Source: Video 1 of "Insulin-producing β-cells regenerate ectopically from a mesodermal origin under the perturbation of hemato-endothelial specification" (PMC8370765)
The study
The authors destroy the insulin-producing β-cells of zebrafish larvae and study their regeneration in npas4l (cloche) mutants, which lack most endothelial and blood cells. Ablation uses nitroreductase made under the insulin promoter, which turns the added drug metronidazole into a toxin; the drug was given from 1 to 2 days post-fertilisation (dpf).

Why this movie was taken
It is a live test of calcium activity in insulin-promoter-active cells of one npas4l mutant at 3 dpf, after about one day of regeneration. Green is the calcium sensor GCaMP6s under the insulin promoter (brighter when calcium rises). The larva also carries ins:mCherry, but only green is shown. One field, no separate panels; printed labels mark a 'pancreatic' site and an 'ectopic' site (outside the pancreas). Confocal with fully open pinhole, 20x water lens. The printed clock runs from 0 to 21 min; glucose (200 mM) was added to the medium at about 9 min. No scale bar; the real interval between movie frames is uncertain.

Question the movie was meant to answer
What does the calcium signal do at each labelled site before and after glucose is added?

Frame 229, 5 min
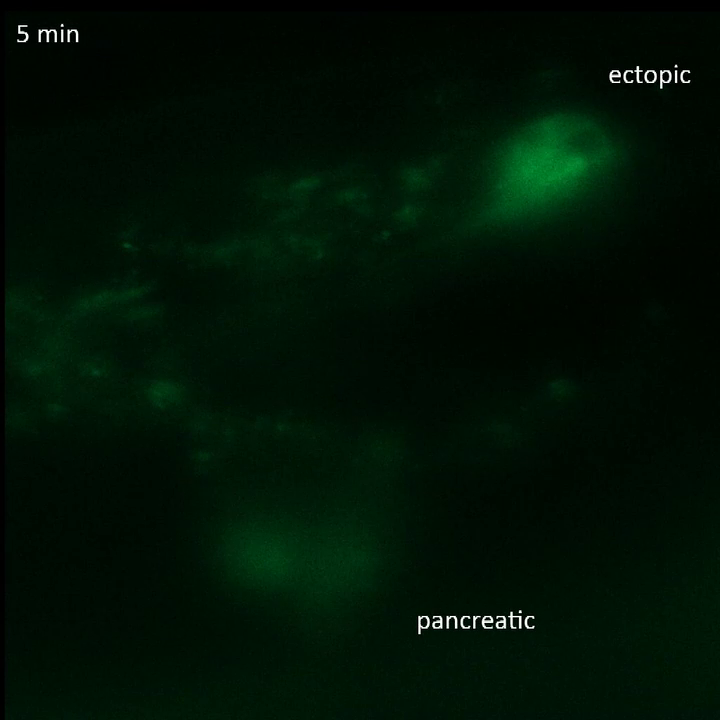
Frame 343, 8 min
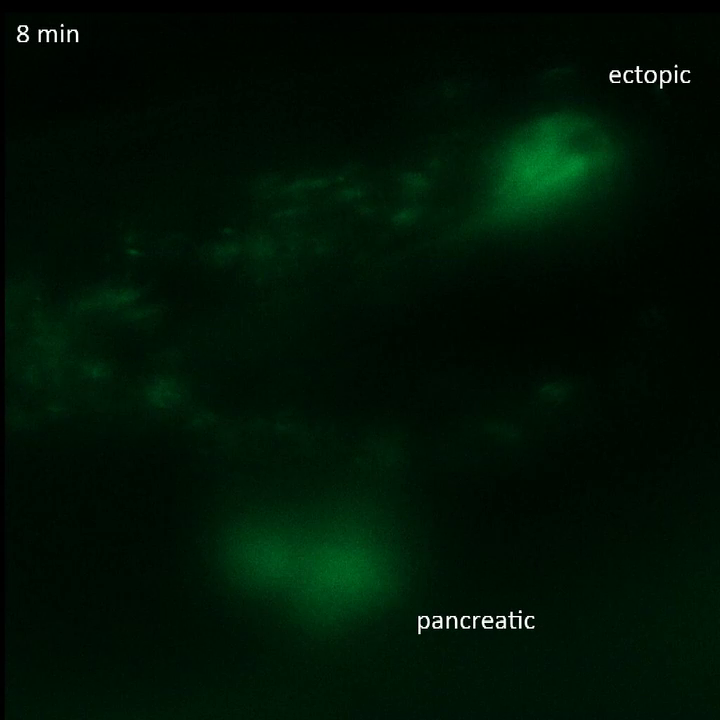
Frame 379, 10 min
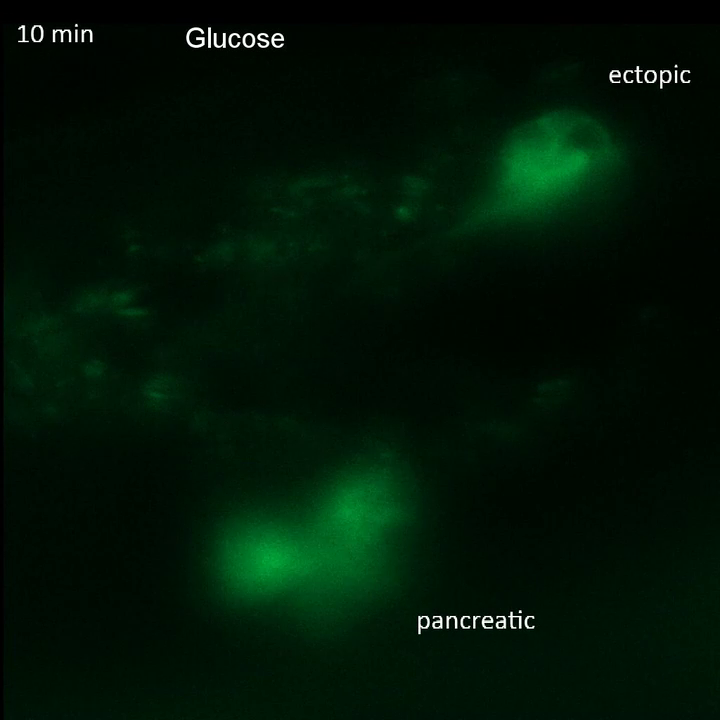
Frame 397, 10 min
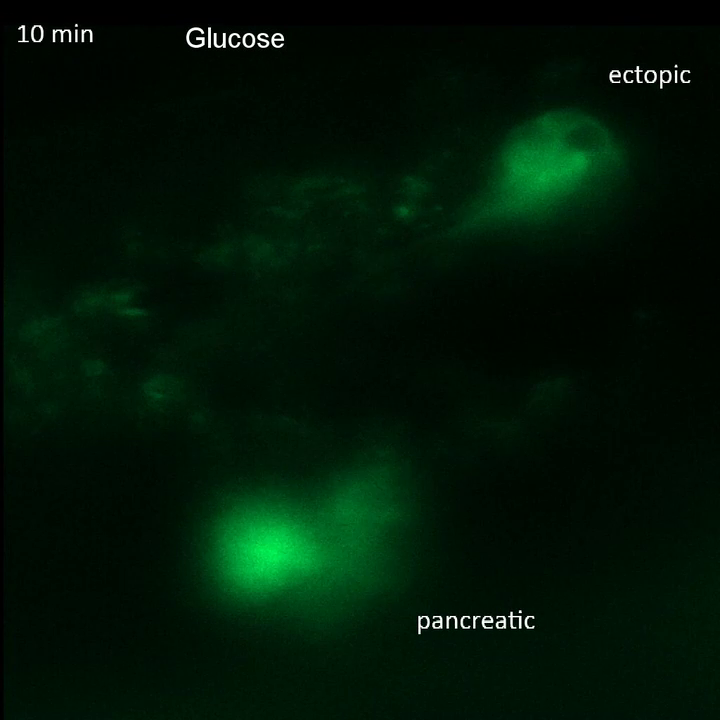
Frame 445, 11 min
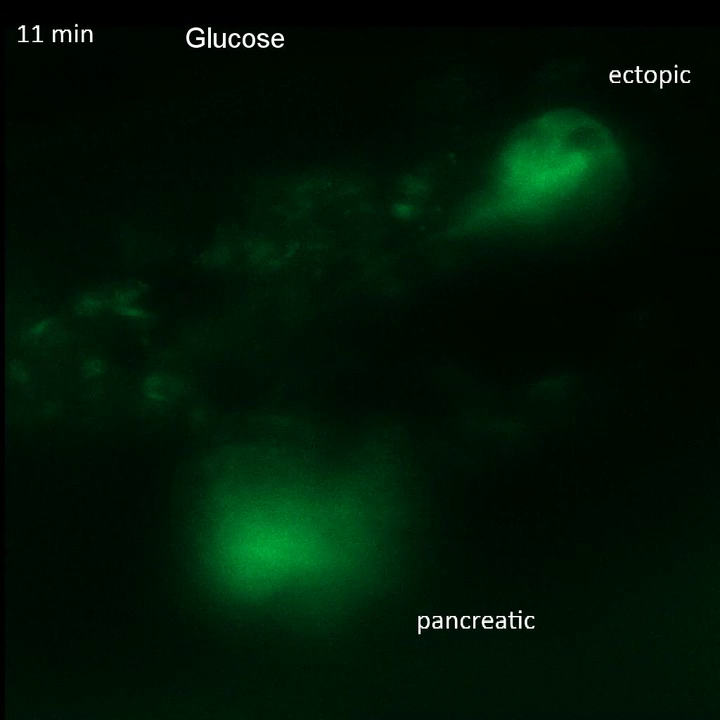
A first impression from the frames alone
Regenerating pancreatic cells fire before glucose, one patch after the other. Seen: the far patch brightens sharply (305) while its neighbour is dim. The neighbour then rises as the first fades (330-343). This precedes the glucose label, and the ectopic signal and flecks barely change. Known: little or no spontaneous β-cell firing was reported in intact 3-5 dpf larvae without stimulation (PMC6300091). Inference: newly regenerated or vessel-deprived cells may be excitable at basal sugar, for example through few K-ATP channels, immature metabolism or raised endogenous glucose. Mounting or light exposure could also cause it.

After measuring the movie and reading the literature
Regenerating pancreatic cells already fire before sugar
In this one fish, two spots of insulin-making cells in the recovering pancreas each had one real calcium burst, about 40 seconds apart, shortly before sugar was labelled as added; the paper already reports that about two thirds of such cells are active before sugar.

The tests that would show why these cells fire cannot be run here: there is one movie of one mutant, with no unablated, sibling or laser-dose control. What follows concerns what is seen.

Both pancreatic patches visible at rest (2 of 2, one larva) have one calcium transient before the glucose label. The far patch rests at 52.6 ± 1.2 grey levels, starts to rise at frame 287, peaks at 127 at 299 and decays with a time constant of about 38 s. Its neighbour stays at 46-49 through that peak, then reaches 82-83 by frames 329-341 as the first fades. The lag is five images, about 40 s by the printed clock.

Artefacts do not explain it. Spillover is about 6%, tissue shift at most 0.5 px per image, sharpness is flat, and the ectopic mass, flecks and background hold steady in the same images. The label appears at frame 361. A clock jump, a field shift and the poorest image match fall at 359-373, probably the pause for addition. Absolute time is unreliable, because Fig 3E and the movie clock disagree by about four minutes on the late burst, so earlier handling is unlikely but not excluded.

One result goes against a simple 'cell one, then cell two' reading. The second event is twice as broad as the right-hand event late in the movie and sits lower, and maps of the later events fit it only partly (R2 0.81). With an open pinhole it may be several cells or one out of focus.

The order is weak evidence too. Of four right-patch onsets not explained by spillover, two lag the left patch, two share its image, and none lead. The lags differ, and other spots lead or fire alone. Recruitment is neither shown nor excluded.

The likeliest account is spontaneous activity before added glucose, which the paper already reports: 66% of 44 pancreatic cells and 67% of 57 ectopic cells active at baseline, citing this video. The paper calls it mild, pictures one baseline image and plots no trace. The ectopic mass also flickers once, at frame 173.

The suggested cause is undecided. The contrast with quiet intact larvae is softer than stated: that paper allows rare spontaneous activity and its 3-5 dpf traces average the whole islet, while intact fish at about 4 dpf show beta-cell coupling in basal glucose. Unablated cloche larvae have weaker glucose responses at 72 hpf, which gives no support to vessel loss raising excitability.

Verdict: a real baseline event of a kind the authors already counted; only its size, timing and order are unreported.

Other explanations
1. Early glucose exposure or medium disturbance before the printed label (about 10%). For: only about 1.6 min before the label, and absolute time is unreliable (Fig 3E times the late burst at 22-24 min, the movie prints 18-20). Against: no field shift, dimming or clock jump until about 353-365; ectopic mass and upper-right spot stay flat until about 365-383.
2. Laser or mounting evoked (about 8%). For: activity starts after about 6 min of scanning with 488 and 587 nm light. Against: local, no progressive rise beforehand. Not excludable.
3. Optical artefact (under 2%): spillover 0.06, shift up to 0.5 px, steady landmarks.
Separate question, independent firing or recruitment from left to right: for recruitment, of 4 onsets at the right patch that spillover does not explain, 2 lag the left (317, 845), 2 share its image (377, 431) and none lead. Against: lags differ (about 40 and 95 s), the two lagging events have different footprints, the left rise at 653 has little follower beyond spillover, the upper-right spot leads at 371 and the low spot fires alone at 575. Four events in one larva cannot decide.

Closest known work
Nearest is the source PMC8370765 (opened): same cells, baseline activity already counted. Left over: the size, timing and order of one pair of events in one larva.
PMC10709271 (opened, figure not viewable): regenerated beta cells with normal vessels, 1 day after ablation, 5 dpf, per-cell traces before and after 200 mM glucose. Closest design; baseline events not described in the passages read.
PMC9007585 (opened): intact larvae at about 100 hpf, prominent beta-beta activity coupling in basal glucose. Older, vascularised, not ablated.
PMC6300091 (opened): intact 3-5 dpf, 'little or no' spontaneous response in whole-islet traces, but 'rare baseline spontaneous activities' in its introduction; ex vivo cells asynchronous; hyperglycaemic cacna1c mutants have raised basal activity.
PMC6395064 (opened): unablated cloche mutants at 72 hpf have fewer glucose-responsive core cells and smaller responses; no baseline firing in the passages read.
PMC8184927 (searched inside): no calcium data.

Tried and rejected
Rejected by measurement: spillover, drift, defocus, bleaching, saturation, and cuts inside 281-359. The same checks do detect the field jump at 359-365 and the shift at 467-479, so they can find a real disturbance; the left-patch 'onset' at 473 coincides with that shift and is discounted.
My earlier reading that factor analysis cleanly gives the same right-hand cell before and after glucose did not survive: the second event is broader and lower than the later right event.
A fixed firing order is not supported. A silent ectopic site at baseline is rejected (frame 173).
Literature searches gave no paper on this sequence, and nothing usable on light-evoked beta-cell calcium.

